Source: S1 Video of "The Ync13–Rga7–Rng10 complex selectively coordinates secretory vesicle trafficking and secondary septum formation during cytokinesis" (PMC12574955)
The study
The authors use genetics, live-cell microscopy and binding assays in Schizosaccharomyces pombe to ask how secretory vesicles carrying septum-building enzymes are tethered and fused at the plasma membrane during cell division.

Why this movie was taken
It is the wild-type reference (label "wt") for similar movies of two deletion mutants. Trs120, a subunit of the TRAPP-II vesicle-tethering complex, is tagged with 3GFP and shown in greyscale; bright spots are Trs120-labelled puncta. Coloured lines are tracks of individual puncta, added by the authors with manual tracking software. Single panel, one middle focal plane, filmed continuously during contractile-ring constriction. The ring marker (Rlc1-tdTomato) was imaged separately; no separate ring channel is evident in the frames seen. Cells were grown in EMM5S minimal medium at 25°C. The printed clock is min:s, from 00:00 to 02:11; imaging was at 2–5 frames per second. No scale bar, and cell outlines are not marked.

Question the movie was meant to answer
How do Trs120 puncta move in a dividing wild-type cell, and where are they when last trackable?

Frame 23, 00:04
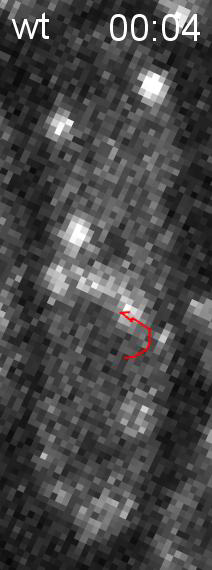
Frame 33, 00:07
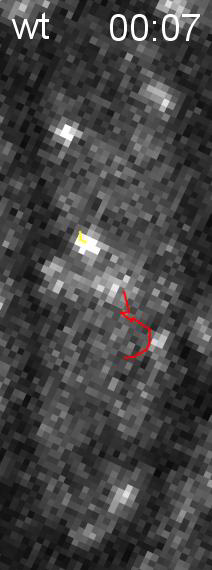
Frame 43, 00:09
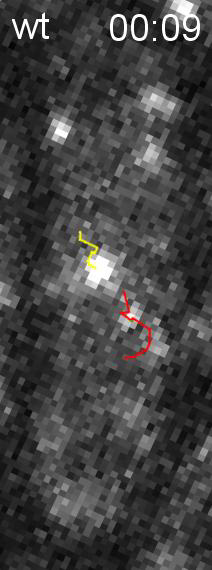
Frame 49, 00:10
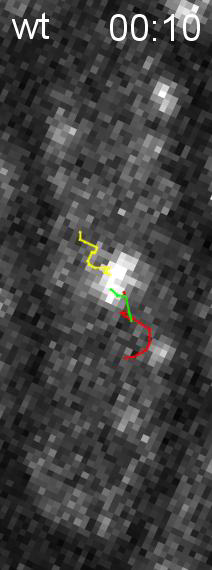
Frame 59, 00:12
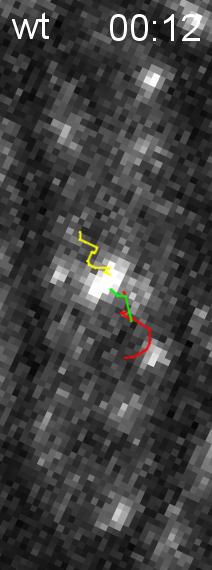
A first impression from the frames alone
Flank-route tracks pinch through one small node, then fan out to different endpoints. Seen: tracks from about 00:03, 00:18, 00:25, 00:52, 01:31 and 01:54 start apart, pass within about a camera pixel or two of each other at one place, then end at different points in the band. Untracked Trs120 signal also sits at or near this node at about 00:21, 00:45-00:47 and 01:00. The notes describe a shared lane but not this waist with divergence beyond it. Inference: the node may be where one persistent cable frays or meets several ring-associated filaments, so it would act as a junction as well as a lane. Projection in one plane and manual track choice could exaggerate the pinch.

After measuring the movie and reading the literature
Apparent vesicle junction is not shown as fixed
In one dividing yeast cell, six hand-drawn paths of transport spots seem to squeeze through one point before spreading out, but all the spots taken together show a loose side lane that is no narrower there, and bright spots wait at that point in only 2 of 12 time windows.

During division, fission yeast sends membrane carriers to the septum. The first reader saw six hand-drawn Trs120 routes pinch through one small node, then fan out, and suggested a cable junction. The tests that would decide this, actin imaging, fast volumes and reliable automatic tracking of single carriers, were not possible here; my automatic linking was too jumpy. Everything below concerns one wild-type cell.

The lines do come together. Five of six pass within about one camera pixel of (148,321); red turns inward about 1.3 pixels short. Independent detection finds a spot within about a pixel of the node in four of six passages, but none near the dark green vertex. The coincidence is not simply invented.

It is not clearly a waist. The drawn bundle is about equally narrow for some distance upstream. Straight lines joining shuffled starts and ends pinch almost as tightly (p = 0.16-0.33), though six tracks give little power, and without red the drawn minimum does fall at the node. Pooled puncta spread 0.9-1.0 camera pixel just before the node and 1.7 just past it, with no minimum there. That test mixes waiting and passing puncta, has 4-18 visits per bin and may include the band edge, so it weakens the junction rather than refuting it.

The extra signal is real but mostly temporary. Bright signal sits at the node in 2 of 12 time windows, weak signal in 6, and almost none in 4. Intensity is near zero at frames 40-60 and 100-115. Against my reading, the node has the second most detections of 12 places checked, though 52 of its 62 fall in frames 189-330. Other puncta wait elsewhere in the lane, so a permanent hub is not shown.

The ync13Δ movie has a loose flank lane too; the rng10Δ movie has none comparable; neither shows a one-pixel node. With one cell each, genotype cannot be judged.

A shared lane is expected: the same laboratory reported For3- and Myo52-dependent delivery, with random walk as a second route. That this lane is a cable is inferred. Some drawn steps exceed the 1.2 µm/s reported for Myo52 cargo under assumed pixel sizes. Fig 5, S8 Fig and the passages I read cover docking positions, not routes.

My reading, at about 65%: a loose lane with changing waiting places, drawn with sparse lines. That sparse drawing makes the pinch is inferred. A junction remains possible, at about 7-8%.

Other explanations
1. Real cable junction or fraying point, about 8%. For: 4 of 6 passages with a detected spot, then different endpoints. Against: no pooled narrowing, no permutation significance. Needed tests, fast volumes with an actin marker and carrier-only tracking, were not possible. Cyan steps (4.3, 2.8, 2.1 px per about 0.22 s) average about 2-3 µm/s for an assumed 0.16-0.22 µm pixel, above the 1.2 µm/s reported for Myo52 cargo at cell tips, so some segments may be linking errors or hops.
2. Fixed docking or membrane site at the node, about 10%. For: two bright episodes, f187-218 and f246-300; high detection count; weak signal in 6 of 12 windows. Against: z 1.2-1.8 in 4 of 12 windows, intensity about -1 at f40-60 and f100-115, and the peak wanders.
3. Geometric channel between cortex and an excluded organelle, about 10%. For: the lane hugs the right side around a dark area. Against: narrowest stretch is not at the node; no organelle marker.
4. Crossing at different depths in one focal plane, about 7% alone: untestable here.
5. Vertices snapped to pixel centres: not supported (phase p=0.43 and 0.14).

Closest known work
Nearest: PMC4833314 (opened by keyword), same lab, same cargo and manual tracking: delivery mainly by Myo52 on For3 cables, Syb1 signal often still for seconds at the division site, Trs120 docking along the furrow, random walk as second route. Left as new: only the suggested waist short of the band, which is not established. PMC3386988 (opened by keyword): exocyst puncta move on cables at about 1.2 µm/s to cell tips, with random walk as alternative; no junction in the passages read. PMC12132233 (preprint of the source, not opened). Searches for cable junctions or merging gave no matching report by title and opening.

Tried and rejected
Vertex snapping to pixel centres (no phase clustering). Node signal as a pure overlay artefact: by f120 three lines already lay near the node, yet intensity rose to 64.9 at f190-215 without a new line there; overlay residue may still explain the weak fixed spot near (144,315)-(150,317) after f346. Strong permanent site (2 of 12 windows). Cyan carrier budding from the parked punctum: source 67.6±3.1 before, 60.6±11.0 and 66.7±3.7 after, 7.7 after the dark green track, not established. Automatic linking was too jumpy for route statistics. A first colour extraction on ync13Δ ran out of memory and was redone.

